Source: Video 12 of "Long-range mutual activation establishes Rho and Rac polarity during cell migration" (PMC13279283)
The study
The authors use optogenetics, mechanical perturbation, drugs and modelling to ask how Rac (front) and Rho (back) activity are positioned in a cell, and test this in migrating primary human T cells.

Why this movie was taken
It tests chemotaxis in 3D. Unactivated CD4+ T cells from healthy donors, nuclei stained with Hoechst, are mixed with bovine collagen in a thin channel. Plain medium is added to one side; medium with the chemoattractant CCL19 and 10 kDa AF647-dextran, a tracer of its diffusion, to the other. Imaging is at the edge of the CCL19 port (10x objective expected). Sections follow in order: control, Y27 (Y-27632, ROCK inhibitor, 20 µM), PTX (pertussis toxin, Gαi inhibitor, 1 µg/ml). Title cards appear. Panels: left, cell tracks over the gradient (purple); middle, nuclei (blue); right, DIC. Tracks probably show the preceding 3 min, as in the related figure. A clock in minutes is printed, reaching 179 min; frame interval probably 30 s. Scale bar length not stated.

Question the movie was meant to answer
How do T cells move over time as CCL19 diffuses into the channel, and does either drug change this?

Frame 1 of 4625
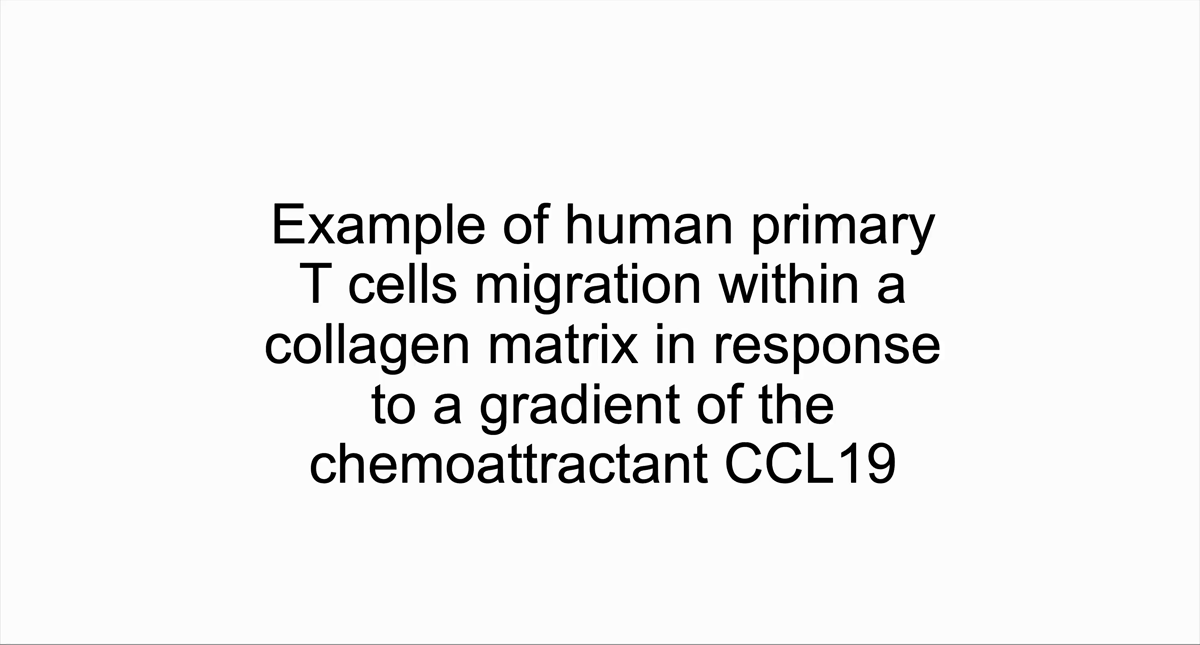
Unactivated human CD4+ T cells, embedded in a collagen gel, are about to be asked to find the source of CCL19, a chemokine that in lymph nodes helps guide CCR7-bearing T cells. CCR7 couples to Gαi, and its activation is known from other work to promote Rac-driven actin assembly at the front, while RhoA and ROCK activate myosin II to contract the rear. In a fibrous 3D matrix, T cells need little adhesion: they push a protrusion through a pore, then squeeze the nucleus, their stiffest part, along behind it. Hoechst-marked nuclei therefore report each cell's path, and the 10 kDa dextran approximates where CCL19, a protein of similar mass, has spread, though chemokine that binds collagen or is taken up by cells could lag behind it.

The experiment separates two needs. Pertussis toxin should block Gαi signalling and so the cell's reading of CCL19; Y-27632 should weaken ROCK-dependent contractility while leaving the receptor able to signal. Directed movement should show as tracks biased up the gradient, whereas faster but random movement would be chemokinesis.

This frame is only the title card, naming T cells, collagen and CCL19, so the cells' starting state, motility and gradient cannot yet be judged.

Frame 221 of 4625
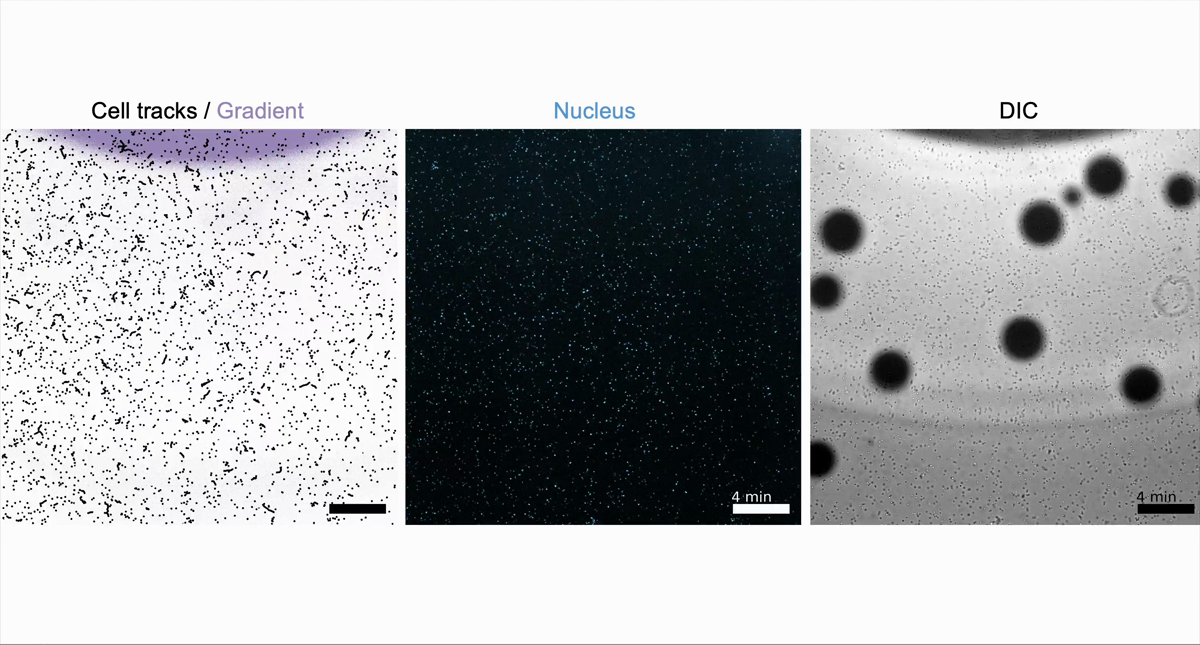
In this first section, the control, most of the T cells are still nearly stationary, because CCL19 has probably barely reached them. At 4 min the dextran is concentrated in the port, with only a faint trace in the neighbouring gel. Cells may sense chemokine too dilute for the tracer to show, so this does not mark the limit of what CCR7 can detect.

The nuclei are spread through the collagen with no build-up at the port, which gives the starting distribution. Most tracks are dots, meaning little displacement over the last few minutes, while a minority are short streaks pointing in various directions, both near the port and far from it. Those cells probably show basal motility: resting T cells can polarise spontaneously and probe gel pores without a directional cue. Some streaks could instead be touching neighbours or slight gel drift. No clear bias toward CCL19 is visible yet.

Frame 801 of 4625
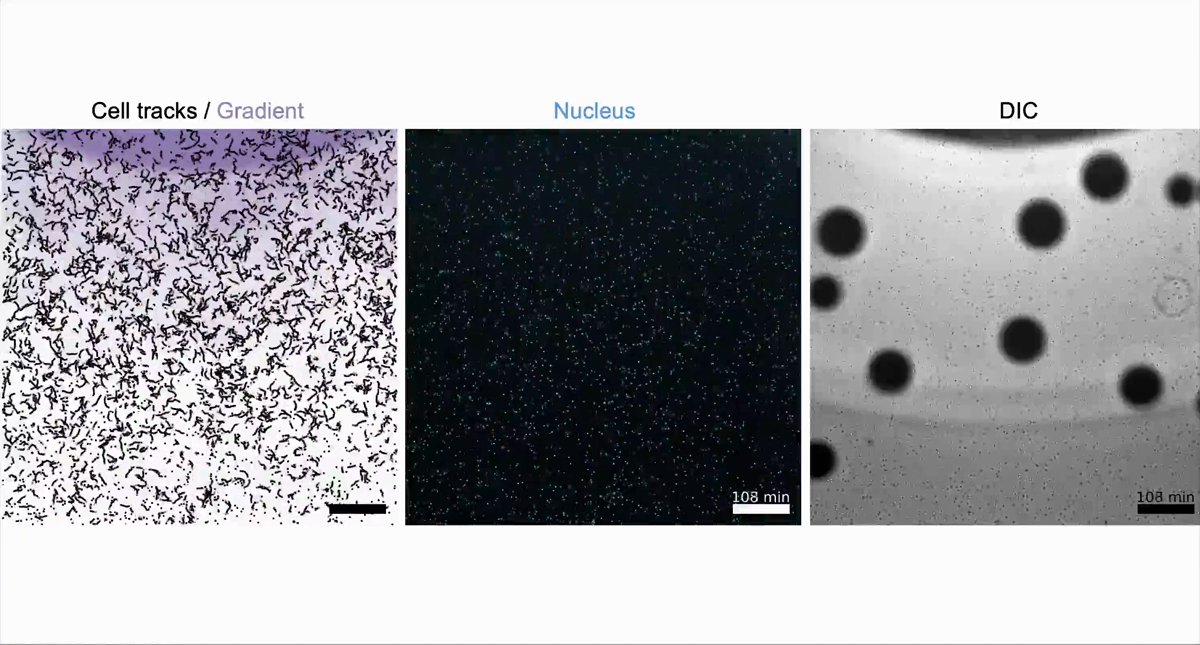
CCL19 is probably switching the T cells from near rest to sustained crawling, and this activation spreads outward from the port. At 12 min most tracks are still dots; by 31 min cells in and beside the port draw longer paths, and the active zone then advances until at 108 min only the farthest strip remains largely quiet. Uniform warming or slow recovery from embedding would not readily produce this moving boundary, though cell-to-cell relay remains possible.

Cells move well ahead of obvious dextran, consistent with CCR7 responding to dilute CCL19. Gαi signalling probably drives Rac-dependent protrusion, with rear contraction helping the nucleus through pores, but neither is imaged here.

The cells also steer. As the tracks renew themselves, their growing ends show which way each cell is heading, and between 60 and 108 min about 60% of steps in the half nearer the port go toward it, with no sideways bias. The tracks are not visibly lined up with the gradient, so this is mostly faster wandering with a modest pull toward CCL19. In other work human T cells in a CCL19 gradient also make a biased random walk dominated by chemokinesis [PMC8033042]. Nuclei have not piled up at the port.

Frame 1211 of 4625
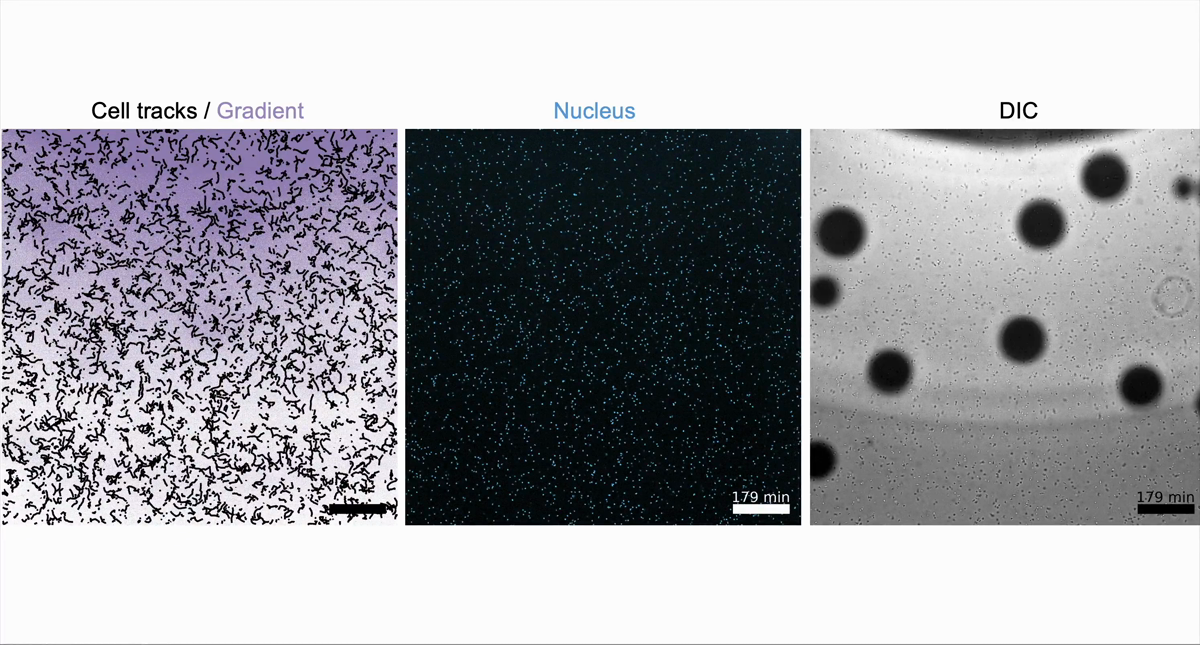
The T cells have now been recruited across the whole field: the last quiet strip, farthest from the port, fills with longer tracks by about 135 min and is still crawling at 179 min, where dextran remains faint. This completes the outward wave and again fits cells responding to dilute CCL19.

Cells nearer the port, exposed longest, keep crawling at an almost constant rate; they do not clearly slow behind the wave. In other work CCL19 makes T cells phosphorylate and rapidly internalise CCR7 [PMC13590099]. If that happens here, enough receptor must remain or recycle to sustain protrusion, or the motile state outlasts strong signalling.

The pull toward the port also persists, with about 62% of steps going toward it in the nearer half and 59% in the farther half, which has now joined in. The dextran extends past mid-field with a more gradual fall-off, yet the cells still find the slope. Nuclei do not visibly crowd at the port, probably because the bias is modest and cells drifting up-gradient are replaced from behind.

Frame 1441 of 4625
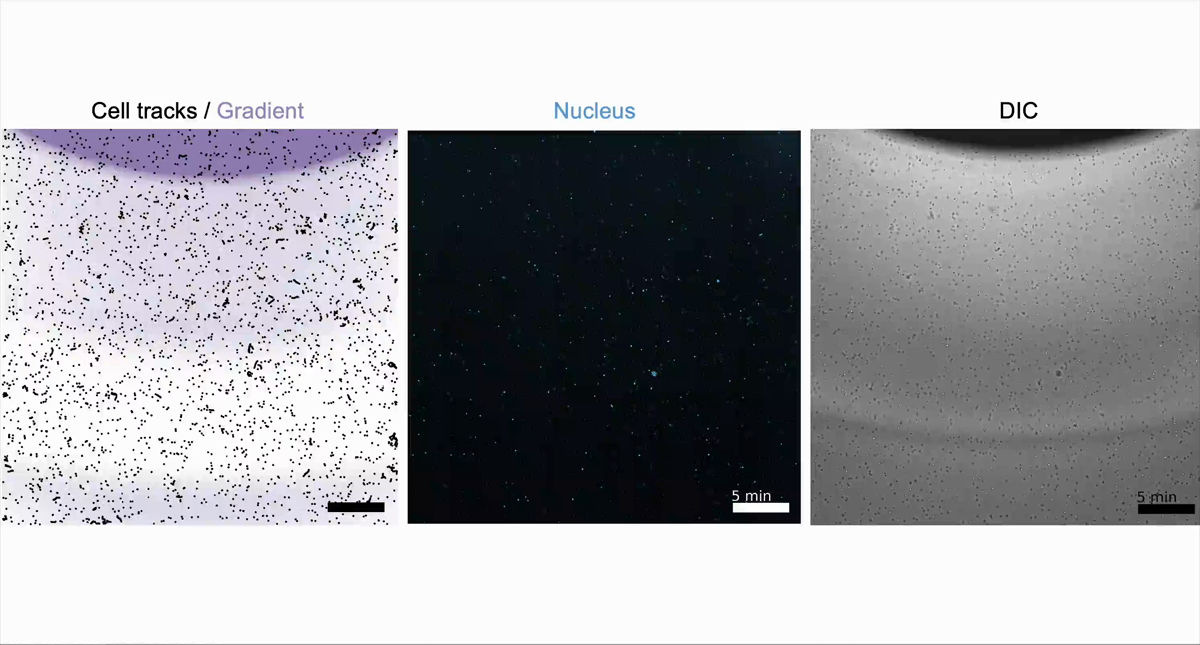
A fresh T-cell gel begins its own exposure to CCL19, and the title card that opens the section names the cells as treated with Y-27632 (Y27). The clock has restarted, so the drop from long paths to dots is a return to baseline, not an arrest of the control cells. Between 4 and 5 min nearly all tracks remain dots, with a few short streaks and small clusters in no common direction, some perhaps swapped identities between touching cells.

ROCK inhibition therefore has not by itself set many cells crawling, although in other cells lowering contractility can release protrusion. Streaks are, if anything, scarcer than in the control gel at the same minute, so the basal wandering of resting cells may need some contractility, but one gel each is thin evidence.

Dextran is still concentrated in the port. The faint haze in the gel is probably largely uneven background, because it reappears beyond a clear zone, which diffusion from the port would not produce. The informative test is whether the outward wave of activation still occurs with weakened myosin II contraction.

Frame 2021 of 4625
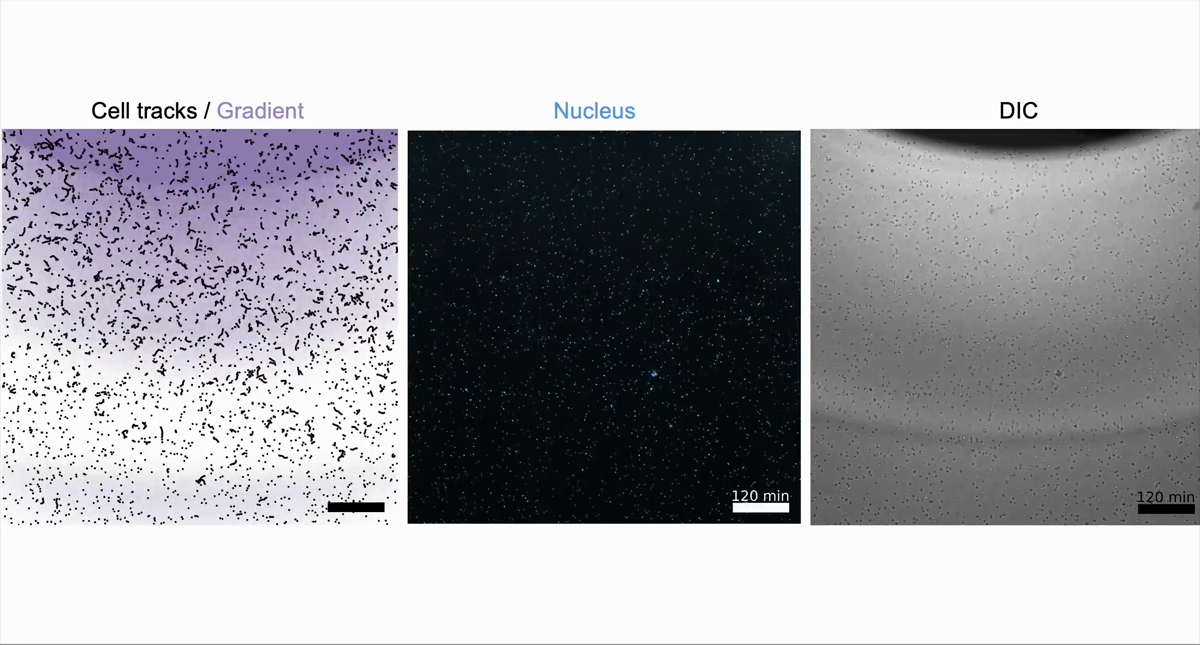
With ROCK inhibited, the T cells still wake in a wave spreading from the CCL19 port. CCR7 signalling can therefore start crawling without full ROCK activity, consistent with Gαi-to-Rac protrusion remaining intact. Cells stay almost uniformly still through 43 min; short paths appear beside the port between about 50 and 60 min, and by 120 min the active zone has passed mid-field, leaving mostly dots farthest out.

The onset is later than in the control, where cells near the port were moving by 31 min. Slower chemokine delivery could explain part of this, since dextran beside the port starts to rise at about 60 min here and about 45 min in the control; a real delay in starting to crawl is also possible.

Paths are short, and cells near the port cover only about half the distance that control cells did, as weakened myosin II contraction would predict if it hinders nuclear passage through pores. Steering nevertheless survives: about two thirds of steps in the half nearer the port go toward it. Front-rear polarity is therefore good enough to read the gradient even with the rear weakened.

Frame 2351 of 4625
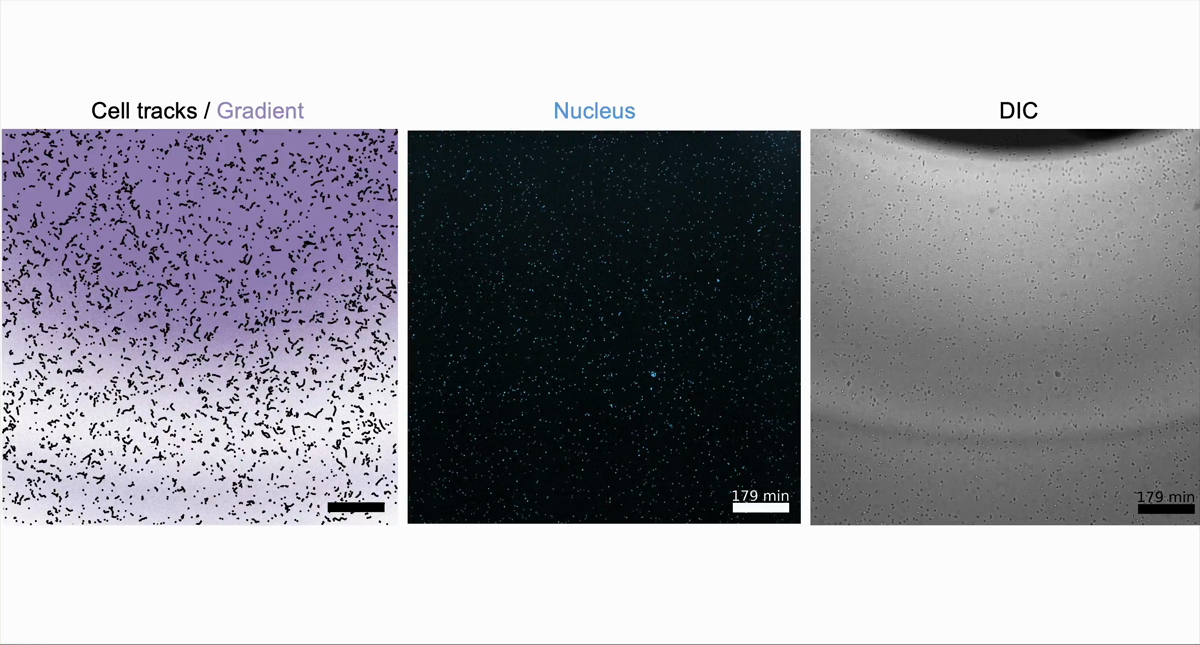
With ROCK inhibited, the T cells complete the wave of activation. Streaks spread through the quiet zone beyond mid-field by about 142 min and reach the farthest strip by about 165–179 min, where many dots still remain. The wave again runs ahead of clear dextran spread, so full ROCK activity is not needed for cells to respond, presumably through CCR7, to what is probably dilute CCL19. Protrusion driven by Rac probably suffices to start crawling.

Most paths stay short and bent, even in the active mid-field. Weak rear contraction, slowing passage of the nucleus through pores, would fit, but different chemokine delivery could contribute. The cells nevertheless keep steering: about 65% of steps in the nearer half and 60% in the farther half go toward the port, so reduced contraction costs distance more clearly than direction.

Near the port many cells leave only dots or short streaks, but their movement holds steady once it has started, as it did in the control, so there is no clear slowing behind the wave. Nuclei still show no obvious build-up at the port, as expected for slow cells with a modest bias.

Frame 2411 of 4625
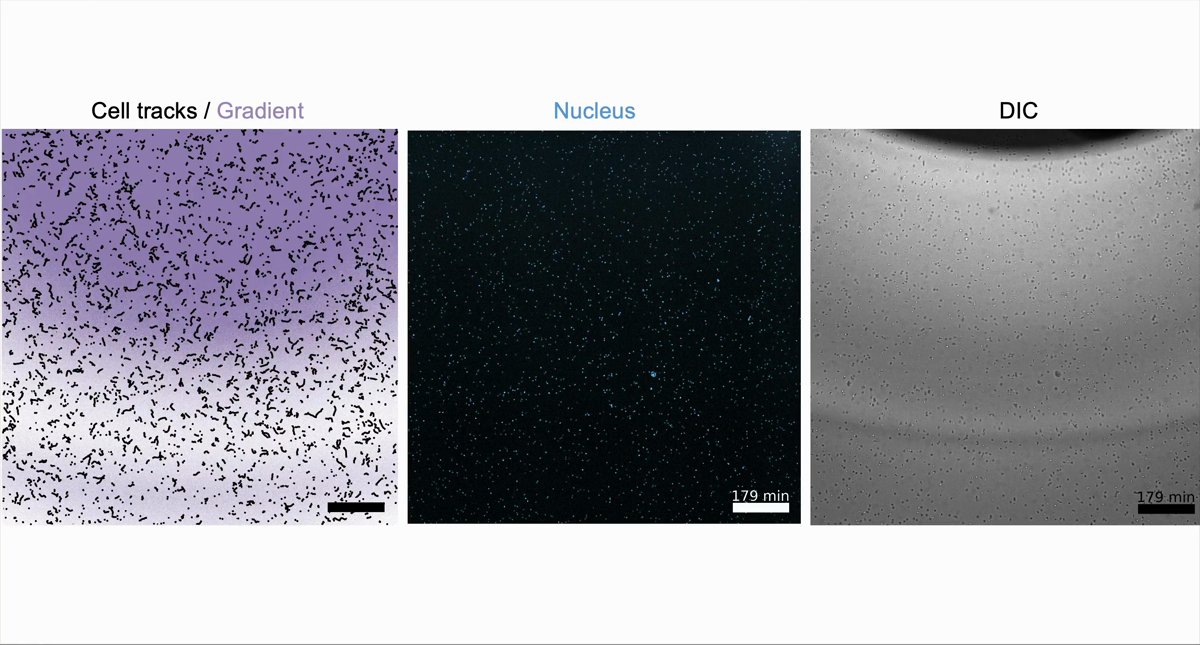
The ROCK-inhibited T cells show no new behaviour here: the clock stays at 179 min and every track keeps its shape, so the movie is holding on its last time point and the cells have not arrested. The state it holds is the one already described, with short, bent paths mixed with dots across most of the field and mostly dots in the farthest strip.

This end state leaves open whether CCL19 itself, acting through Gαi, drives the outward wave. If the next gel is the pertussis toxin one, as the section order suggests, cells that stay still as the dextran spreads would point to Gαi signalling, whereas a similar wave would favour a Gαi-independent trigger or incomplete block.

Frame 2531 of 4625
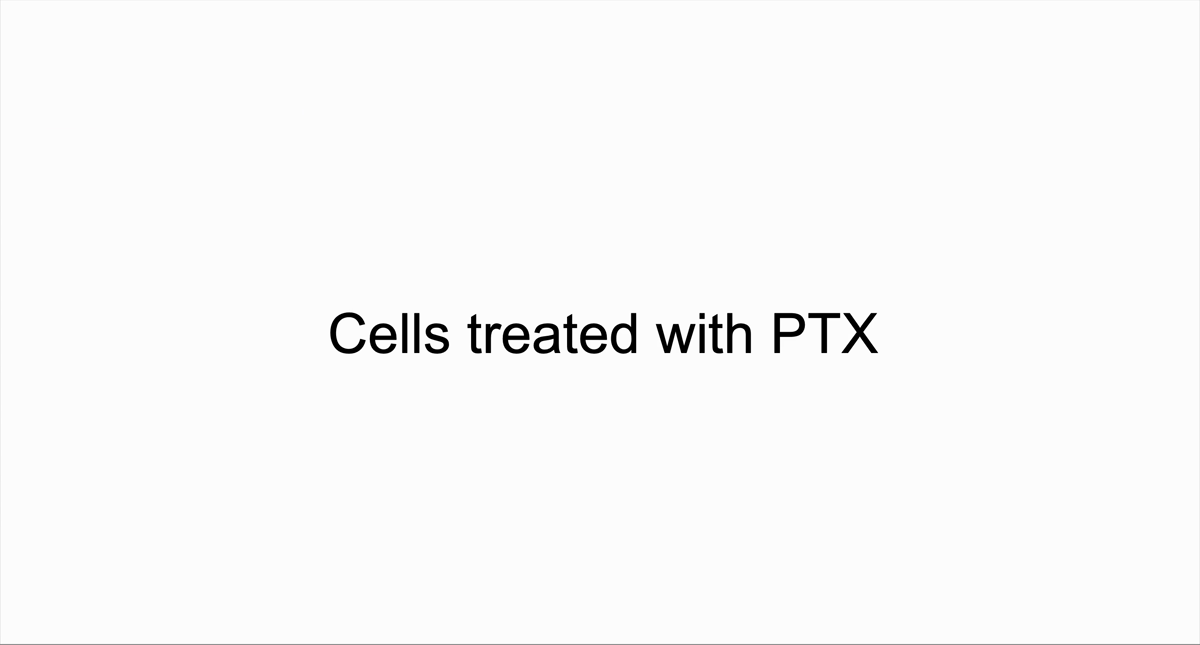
The third group of T cells, named on this title card as treated with pertussis toxin, should face CCL19 with CCR7 present but largely cut off from Gαi. From other work, the toxin's enzymatic subunit enters the cell and ADP-ribosylates a cysteine of Gαi, so an activated receptor can no longer switch the G protein on [PMC3202852]. Unlike ROCK inhibition, this acts upstream, at the step between sensing chemokine and polarising, and should leave the actin and myosin machinery itself usable.

No cells are visible yet, so their response is unknown.

Occasional short streaks would fit basal motility that does not need Gαi. One caution is that the toxin's binding subunit alone can stimulate T cells through surface receptors [PMC3202852], so not every change in movement need reflect lost Gαi signalling.

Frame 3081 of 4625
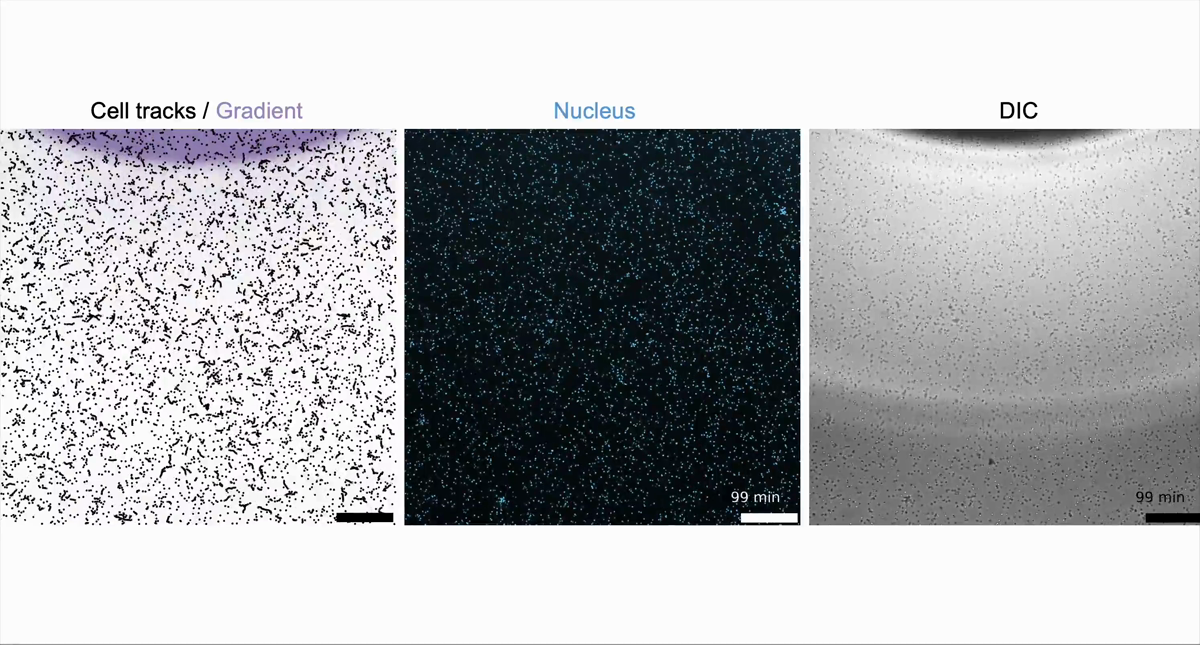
Most pertussis toxin-treated T cells stay at rest, and the outward wave from the CCL19 port is missing. At 8 min the great majority of tracks are dots, with a minority of short, variously oriented streaks scattered over the whole field. This is the same basal movement per cell that control cells showed at the same minute; the gel simply holds about half again as many cells, so streaks and touching dots look more plentiful. Bright nuclear clumps hold their place, so gel drift does not explain the streaks.

By 99 min, with dextran entering the nearby gel, the cells move only about one and a half times as much near the port, where control movement had risen about eightfold. The small rise is somewhat stronger nearer the port, so a weak residual response is possible, but the steps show no preference for the port.

This is close to the outcome expected if CCL19 recruits cells through Gαi: blocking it removes both the wave and the steering, while a basal, Gαi-independent motility continues. Rac-driven protrusion evidently remains usable. Nuclei do not gather at the port.

